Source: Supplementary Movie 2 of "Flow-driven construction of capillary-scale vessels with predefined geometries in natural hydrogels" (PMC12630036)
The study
The authors use a femtosecond laser to cut hollow channels of set shape in collagen or fibrin-collagen gels inside microfluidic devices, seed human umbilical vein endothelial cells (HUVECs) on one side of the gel, and follow what the cells do in the channels with or without flow.

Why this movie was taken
It is one of a pair comparing static and flow culture in straight channels 20 µm in diameter. This one should be the flow condition: a 10 mmH2O pressure difference drives medium through the gel from the side without HUVECs towards the seeded side. Single-panel phase-contrast view, no fluorescent marker, apparently joined from adjacent fields; 20× objective, one image every 15 min for 24 h, from day 2 to day 3 after seeding. The gel is probably collagen. No clock or scale bar is seen in the frames checked.

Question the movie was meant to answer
How do the cells in and near the channel move and arrange themselves over 24 h under flow?

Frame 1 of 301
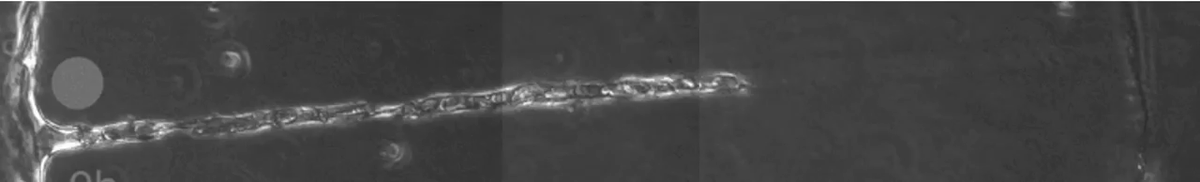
Human umbilical vein endothelial cells are colonising a laser-cut tunnel, nominally 20 µm wide, through a gel that is probably collagen. They were seeded on one face of the gel, where they form the bright, cell-lined border, and they enter the tunnel from there. Endothelial cells crawl by pushing out actin-rich protrusions and gripping matrix through integrins, while VE-cadherin junctions hold neighbours together, so they tend to advance as a connected file. A ready-made tunnel should spare them much of the proteolysis that sprouting through intact gel demands.

If this is the flow condition, medium enters from the unseeded face and runs against the cells' advance, reaching them first at the tip and on their matrix-facing side. In other microfluidic models, flow in this basal-to-apical direction promotes sprouting. The movie asks whether these cells advance, retreat or rearrange over the day.

At this start, two days after seeding, a continuous cord already spans roughly 60–65% of the gel, joined to the seeded layer at a flared mouth. Overlapping, elongated phase-bright outlines suggest several cells packed along its length. Beyond the tip, no cells are visible up to the far gel edge. Phase contrast alone cannot show whether the cord has an open lumen, and one frame cannot show flow or movement.

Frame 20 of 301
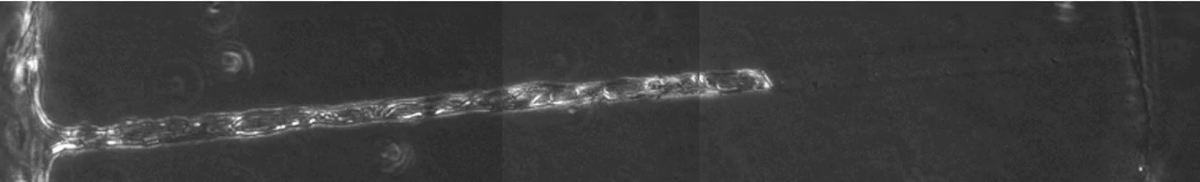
The endothelial cord is lengthening against the presumed flow while its cells keep rearranging behind the front. After a slight early pullback and rounding, the tip moves steadily forward, gaining about one cord width overall. With a new image every 15 min, each held for about three frames, that took 1.5 h, a plausible pace for crawling endothelium. The leading end changes from tapered to blunt, as if the front cell or cells now press across the tunnel. Actin protrusion with integrin grip on the wall probably drives this, though no fine protrusions are resolved.

Behind the tip, bright cell outlines shift and reshape from image to image, so neighbours are moving or changing shape without breaking the cord. The half nearer the mouth looks somewhat wider, with long cell edges along the walls. Cells entering from the seeded layer, spreading, or lumen opening could each explain this. At the mouth, thick bright edges thin and extend inward, compatible with cells being fed in, but no single entry can be followed.

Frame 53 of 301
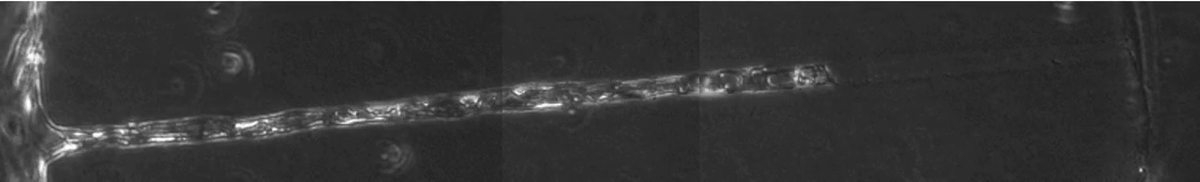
The leading endothelial cell or cells move in steps: a near-pause, then a faster, steady advance against the presumed flow. For roughly the first third of the interval the tip barely gains ground while a compact, phase-bright body sits just behind the blunt end. The front then extends along one tunnel wall as a narrow process with a bright end, and rounded, granular material reappears close behind the new blunt front. This fits the crawling cycle of protrusion, adhesion and actomyosin-driven forward movement of the cell body, although a follower overtaking the leader is also possible.

The cord gains about three of its own widths in 2.75 h and now spans just over 70% of the gel. Taking the cord as 20 µm wide, the faster phase runs at about 25–30 µm/h, plausible for endothelium. Presumed counterflow has not stopped it.

The cord stays continuous to the mouth while its cells keep reshaping, so followers are probably migrating or elongating to match. A darker segment behind the tip could be a flattened cell or a lumen.

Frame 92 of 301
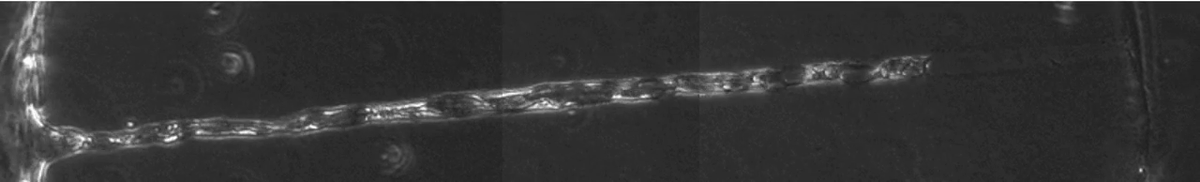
The leading endothelial cells pull away from the cord, and their followers later close most of the gap. The front group keeps moving against the presumed flow, gaining about four cord widths in 3.25 h (roughly 25 µm/h) to reach just over 80% of the gel. Behind it, the link thins to a fine strand, and the cell at the cord's new end draws back and rounds into a phase-bright ball. The leaders then also separate into two bright bodies.

Unequal traction probably strained the cell-cell junctions, leaving a retraction fibre and a cell that recoiled. Mitotic rounding also fits: the ball lasts about an hour and looks two-lobed in one image before flattening, so division is possible, but two daughters cannot be followed. The cord then extends past its former end, nearly meeting the leaders. Thin processes may still bridge the dark gaps, which here favours stretched cells over the lumen suggested earlier. The leaders' steady advance suggests they do not need pushing from behind.

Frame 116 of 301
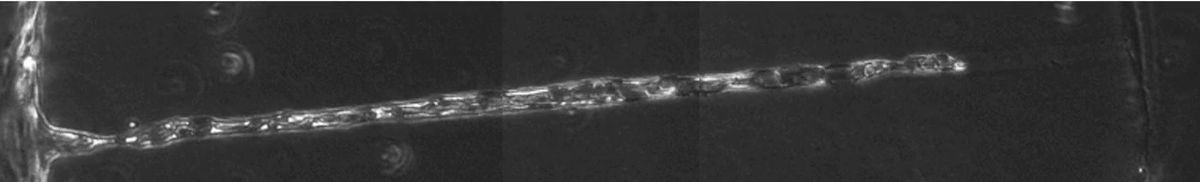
The followers reconnect with the leaders, and the endothelial file stretches along its length as its front creeps on. The last dark gap narrows, then fills with overlapping cell edges, so contact is probably restored, although junctions cannot be resolved. The leading cell then pulls ahead of its follower on a thin link. The follower's granular body stays nearly in place before moving up behind it, leaving a new thinned stretch at its rear. Such repeated stretch and catch-up suggests each cell generates its own traction while staying tethered to its neighbours.

The tip advances in short steps with pauses, gaining about 1.5 cord widths to reach roughly 85% of the gel. At about 15 µm/h, if the movie spans 24 h evenly, this is slower than before but still against the presumed flow.

Near the seeded layer, the wavy cord straightens and the cells at the mouth draw out into a long taper with a narrow neck. Axial tension, or cells moving inward faster than they are replaced, could explain this.

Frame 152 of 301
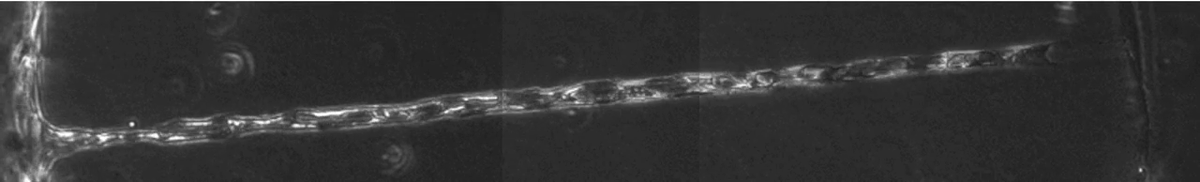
The leading endothelial group breaks from its followers again, contracts, then surges toward the far gel edge. The two front bodies close into one compact group, whose rear draws in to a point while its front stalls and turns blunt, shortening it by about a fifth. This suggests actomyosin contraction with rear release. The front then spreads into a thin, low-contrast, forked end, with processes apparently along opposite tunnel walls, so the leader is probably flattening as it grips them. An open-ended tube is possible but unproven.

Followers extend thin, dark-edged processes across the gap and apparently regain contact, though the link remains sparse. The tip gains about four cord widths, reaching about 94% of the gel (roughly 25 µm/h if the movie spans 24 h evenly). Isolation therefore did not stop the leaders, and the earlier slowing was temporary, even against presumed flow.

At the mouth, the narrow neck fills with elongated cell edges and widens, which suggests the seeded layer is still supplying cells and weakens the earlier idea of depletion.

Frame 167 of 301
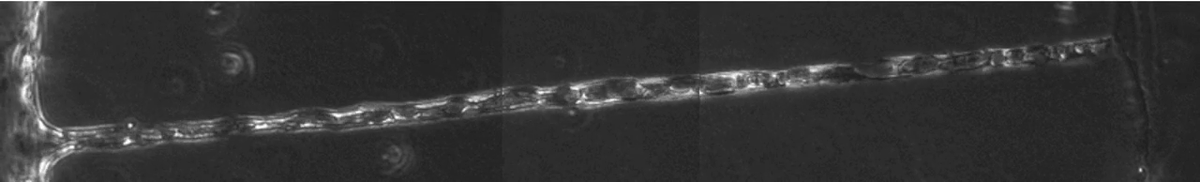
The leading endothelial cell first sends a thin process to the far edge of the gel, and cell bodies then move up behind it. The bulk of the front gains little at first, while a faint extension appears ahead of it. A bright edge then advances quickly along one tunnel wall and almost stops at the gel border. The tip gains about two and a half cord widths in 1.25 h (roughly 40 µm/h), but much of this is protrusion, so bodies probably move more slowly. The wall likely guides actin-driven extension, even against presumed flow.

Behind it, a compact, rounded body moves forward by about 1.5 cord widths, with another curved cell edge close behind. The long, clear stretch ahead of it shortens and fills with granular outlines, favouring a stretched leader over a stable lumen. A thin, dark-edged link remains farther back, so the file is connected but unevenly packed.

Near the mouth, the cord narrows, then refills with cell edges, consistent with intermittent supply from the seeded layer.

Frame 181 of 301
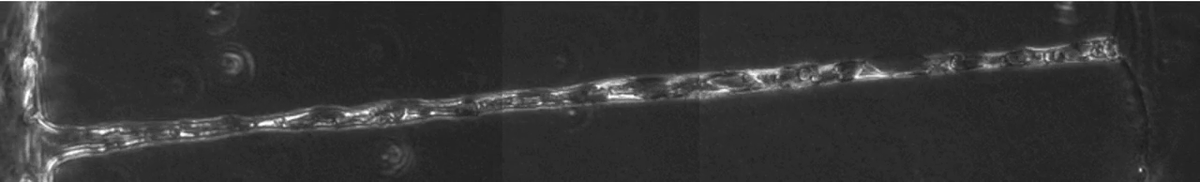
The leading endothelial cells have reached the far gel border, and their bodies now fill the tunnel's end. The thin tip draws back and re-extends by less than half a cord width, then a blunt, granular front occupies the full tunnel width at the border. This supports the earlier reading that protrusion arrived first and bodies followed. No cell is seen spreading out beyond the gel. Loss of the guiding walls, or stronger flow at the inlet, could be holding them there.

The gap that opens among the leaders closes again as cells pack in. Farther back, a follower spreads into a triangular shape, pulling on a thin strand to the cell ahead, a sign of tension.

Mid-cord, bright cell edges along both walls advance about one cord width together with the dark area ahead of them (about 20–25 µm/h if the movie spans 24 h evenly). Followers are therefore migrating themselves, and this dark area is probably a cell body rather than a fixed lumen. A constriction persists nearer the mouth, while paired edges flank the entry.

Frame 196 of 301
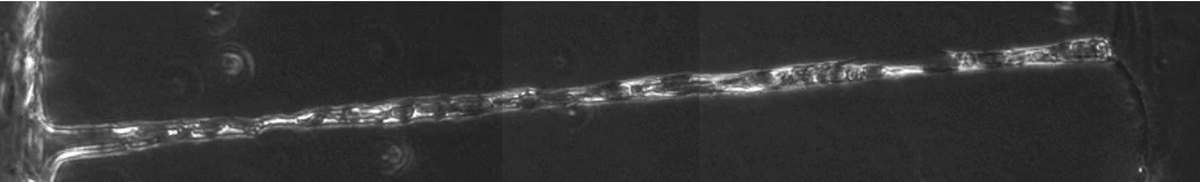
The two groups keep their own motility while the link between them thins. The leading endothelial cells stay held at the far gel border, their front moving back and forth by less than half a cord width, while their rear draws forward. The group shortens by roughly 15%, so the cells are probably packing behind a stalled front, with rear contraction and release.

The follower's triangular front becomes a narrow, phase-bright wedge along one wall and advances steadily by about 1.5 cord widths in 1.25 h (roughly 25–30 µm/h), still against presumed flow. Its granular body stretches forward behind it. The gap stays open because both sides move, narrowing only later. The bright strand across it gives way to a thin, dark-edged link along the same wall, so the two groups probably stay tethered, though contact cannot be resolved.

Mid-cord, paired bright edges and the dark area ahead again shift together by about one cord width, mostly in the second half, further supporting migrating cells over a fixed lumen. The constriction near the mouth stays in place and tightens, perhaps under axial tension.

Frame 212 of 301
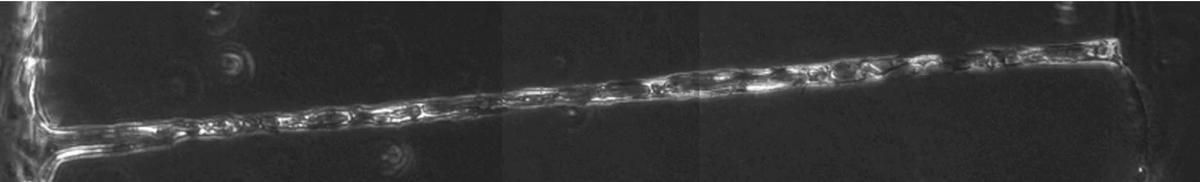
The followers slow and gather behind the gap while contact with the leaders is partly rebuilt. The wedge-shaped cell at the followers' front moves forward, slips back slightly, then creeps on, gaining about three-quarters of a cord width in 1.25 h (10–15 µm/h). Its bright rear gains more, so the cell shortens and thickens along one wall, as expected when rear release outpaces protrusion. A thin process runs along the opposite wall and seems to span the gap, so the tether probably persists. A dark, thin link also opens behind the wedge, suggesting it is a separate cell pulling from the granular body behind.

The leaders edge forward by less than half a cord width, and their end flares slightly at the gel border, perhaps beginning to spread there. Mid-cord, a bright cell edge still advances by about one cord width while the dark area ahead of it barely shifts and so shortens. Followers there keep migrating even as the wedge cell slows, so speed varies from cell to cell. Near the mouth, the constriction fluctuates, then fills with granular cell edges, which favours passing cells over a fixed narrowing.

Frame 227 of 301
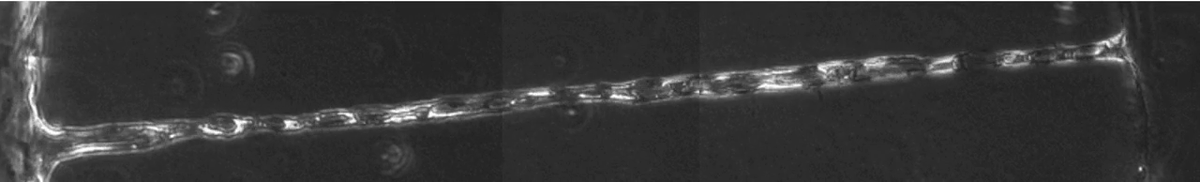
The leading endothelial cells now turn out of the tunnel and onto the far gel face. Their blunt front opens into a Y, with thin arms along the border on both sides of the exit, first on one side and later on the other. This confirms the slight flare noted earlier and weakens my idea that lost walls or inlet flow were holding them back. Adhesion to the open face probably gives new traction, and the leaders' rear draws in by about one cord width while their bodies narrow.

Retreat of this rear widens the gap, and the link thins to a dark strand that fades. The follower's compact cell first holds still, then advances about three-quarters of a cord width (20–25 µm/h if the movie spans 24 h evenly). A faint, dark-edged front now lies ahead of it, probably a flat lamella or thin process, so renewed contact is uncertain.

Nearer the mouth, the cord becomes beaded, with rounded bodies between narrow necks, consistent with cells contracting or being stretched apart.

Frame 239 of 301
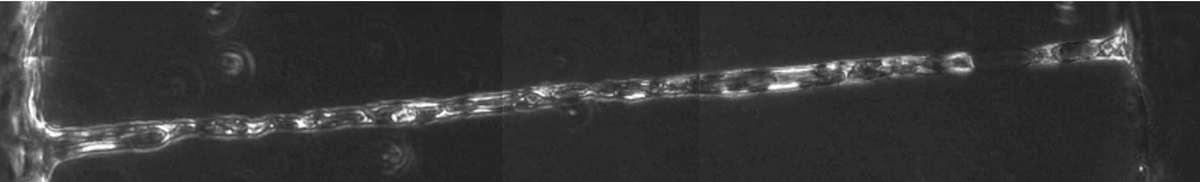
The leading endothelial cells draw themselves up against the exit and again leave the followers behind. Their rear moves forward by about one and a half cord widths in 1 h, while their front stays anchored to the far gel face, so the group shortens by about a quarter. One arm lengthens along that face and then shortens slightly as cell edges fill the triangular exit, suggesting that contraction is pulling cell bodies toward this new adhesion.

The follower's front cell first rounds up, then spreads a bright wedge along one wall and a thin dark process along the other. It ends blunt, the dark process no longer visible, for a net gain of about three-quarters of a cord width. It is probably probing both walls, and its process withdraws or flattens without visible lasting contact. The gap widens by more than half a cord width; the faint lines across it could be bare walls or very thin processes.

Near the mouth, cell edges partly fill the necks of the beaded cord, but a row of bright bodies and a narrow stretch remain, so the uneven packing eases rather than ends.

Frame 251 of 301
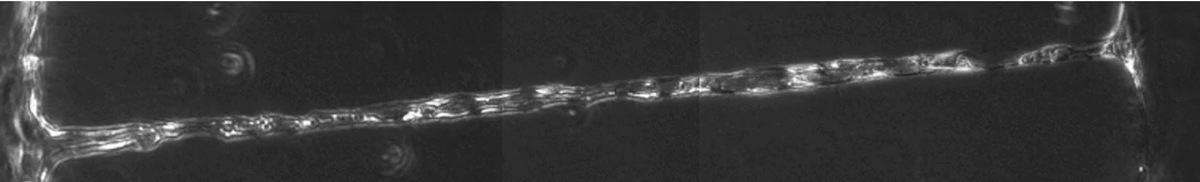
The leading endothelial cells commit to the far gel face, spreading from the tunnel exit in both directions. A bright arm first appears along one side of the border and thickens. The opposite arm extends later and becomes a long, smoothly curved edge, resembling the flared mouth at the seeded end. Adhesion to the open face with contraction across the corner probably produces this concave shape, still against presumed flow.

The cell just behind them does not follow. It stays in the tunnel, its rear slipping back by about half a cord width, while the exit cells draw forward and the link between the two thins to narrow, dark-edged strands. The leading group is therefore stretching apart rather than shortening, as it did before.

The followers' front cell rounds briefly, then re-elongates, and only at the end sends a pointed process toward the leaders. The gap narrows from both sides and a thin strand seems to span it, though junctional contact cannot be resolved. Toward the seeded side, part of the cord slims, perhaps under tension.

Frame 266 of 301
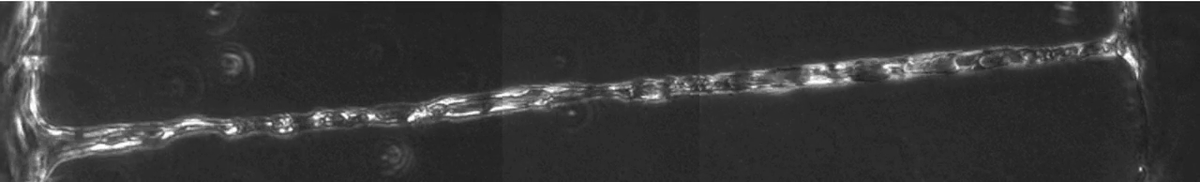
The followers rejoin the leading endothelial cells, and the file now fills the tunnel from one gel face to the other. The gap first widens as the rear of the leading group contracts forward into a compact body near the exit. That rear then slips back while the followers' front sends a thin process along the tunnel, and granular cell outlines abruptly fill the space. This closure outpaces the crawling seen earlier, so thin processes probably already bridged the gap before cell bodies thickened along them. Contact looks restored, but junctions and an open lumen remain unproven.

Just behind, a follower rounds up and then advances about one cord width (15–20 µm/h if the movie spans 24 h evenly), a dark stretch moving with its rear. That again favours migrating cells over a fixed lumen. Mid-cord cells barely move, so advance is local rather than a push along the whole file. The arms on the far face fluctuate without clear net spreading and probably serve as the anchor.

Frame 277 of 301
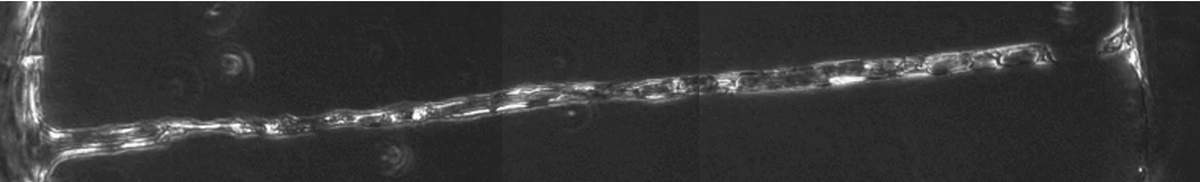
The exit cells tear away from the file again, so the reconnection in my last note was brief and probably weak. The link first thins to narrow, dark-edged strands. The exit group's rear then draws forward by about one cord width between closely spaced images, clearly faster than the crawling seen here, and the cells end as a compact wedge against the far face. Contraction toward this anchor, with sudden rear detachment, fits best: adhesion to the face apparently outlasts attachment to the followers. The arm along the face lengthens first, then its thick part draws back toward the exit.

The followers barely recoil when the link thins. Their blunt, full-width front then gains about three-quarters of a cord width (roughly 30 µm/h if the movie spans 24 h evenly), so they evidently generate their own traction, still against presumed flow. A bright body behind them also advances, whereas a bright edge nearer the mouth barely moves, showing again that migration is local. Rounded outlines fill the followers' end, favouring packed cells over a lumen.

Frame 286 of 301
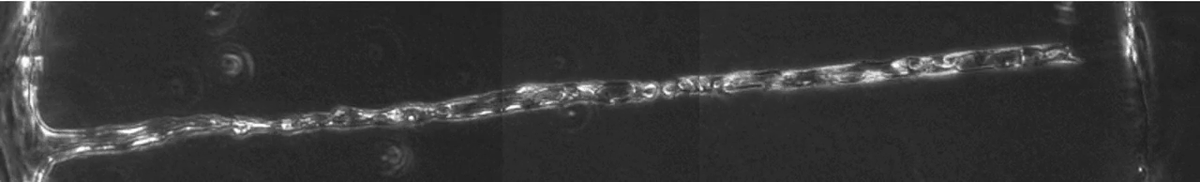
The exit cells leave the tunnel completely and flatten along the far gel face, completing their crossing against the presumed flow. Their granular wedge disappears from the exit within one 15 min step, leaving thick, stepped edges along the face that then smooth into a slim strip. The rear probably detached and contracted toward the face before the cells spread. This supports the earlier reading that the arms served as an anchor, although cells moving out of view cannot be excluded.

The followers now form the front in the tunnel. Their blunt end creeps forward, then draws out into a point along one wall, gaining about one cord width in 0.75 h, half of it late (roughly 30 µm/h). No link to the exit cells is resolved, so contact with them is evidently not needed.

Mid-cord, elongated cells give way to a narrow row of rounded bodies while the front advances. Local contraction or axial stretching could explain this; a continuous open lumen there looks unlikely. About a third of the way in from the seeded layer, one lumpy bright body rounds into a sphere half a cord width across, then shrinks to a spot. It could be a dying or rounding cell, or a refractile body leaving focus.

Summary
HUVECs use the laser-cut tunnel as a guide, crawling as a loosely coupled file in which cells generate their own traction. Times count one image per 15 min; the recording ends at frame 288, after which the file replays its start. Rates take the cord as 20 µm wide. At the start, the file already crossed about 65% of the gel. Its front advanced in steps, mostly at 15–30 µm/h, probably by protrusion, adhesion and actomyosin contraction, reaching about 85% by 9.5 h and 94% by 12.5 h. A thin process neared the far border by 13.75 h, and cell bodies filled the tunnel's end by 15 h.

Behind the front, the whole file drifted forward, though unevenly: typically 5–7 µm/h in the half nearer the mouth, 10–15 µm/h farther on and about 20 µm/h near the front. This gradient should stretch the file, and it fits the gaps that opened toward the front.

The leaders separated from their followers by about 6–6.5 h, then repeatedly regained apparent contact and pulled away. After stalling at the border, they began to flare at about 17.5 h and had arms on the far gel face by 18.75 h. Followers briefly filled the gap from about 21.5 to 22.25 h, but the exit cells tore away by 23 h and flattened along the face by 23.75 h. The followers then formed the tunnel front. No continuous open lumen was demonstrated.

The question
The movie answers this partly. Endothelial cells advance as a mostly single, elongated file, with leaders pausing, contracting and surging while followers lag and catch up. Frames 1 and 116 show the advance, 196 the leaders at the far border, 239 their anchorage there with a gap behind, and 286 their departure, with followers still in the tunnel. Near the mouth, the cord thins, refills and becomes beaded, suggesting intermittent supply from the seeded layer.

The companion movie, presumably the static partner, looks different: its cord breaks into several isolated pieces with long sparse or bare stretches, and a slender leader reaches the far face only near the end. Its front also surges, so the clearer contrast is how continuous and well filled this file stays. In other gel devices, flow from the basal side promotes sprouts that grow against it (PMC6697031, PMC8876009), which would fit. But each condition is one channel, the flow assignment is inferred, and flow is not visible. Phase contrast resolves neither junctions nor a lumen.

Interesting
First, leaders keep advancing after visible contact is lost, and followers barely recoil when the link finally tears. Traction may be cell-autonomous, with junctions acting as intermittent tethers. I am fairly confident about the separations, less so about complete detachment, since thin processes often persist across gaps. Membrane and VE-cadherin labels, traction microscopy and laser cutting of links would test this.

Second, leaders stall at the exit for two to three hours, then anchor to the far face before their rear releases. The edge may be a mechanical checkpoint where cells must gain new adhesion. The sequence is clear, but its cause is uncertain. Varying exit shape, matrix coating and flow, with paxillin and actin imaging, would separate adhesion from flow effects.

Third, dark segments often travel forward with cells for hours, and the cord near the mouth stays uneven once it beads. Cell packing and axial tension may therefore mimic or delay lumen formation. I am moderately confident that the moving segments are not fixed lumens. The best lumen candidate is the tunnel mouth, where paired edges enclose a smooth, wider centre from about 15 to 19 h, but flat cells could look the same. Confocal membrane and podocalyxin imaging, dextran perfusion and mild myosin inhibition would test this.

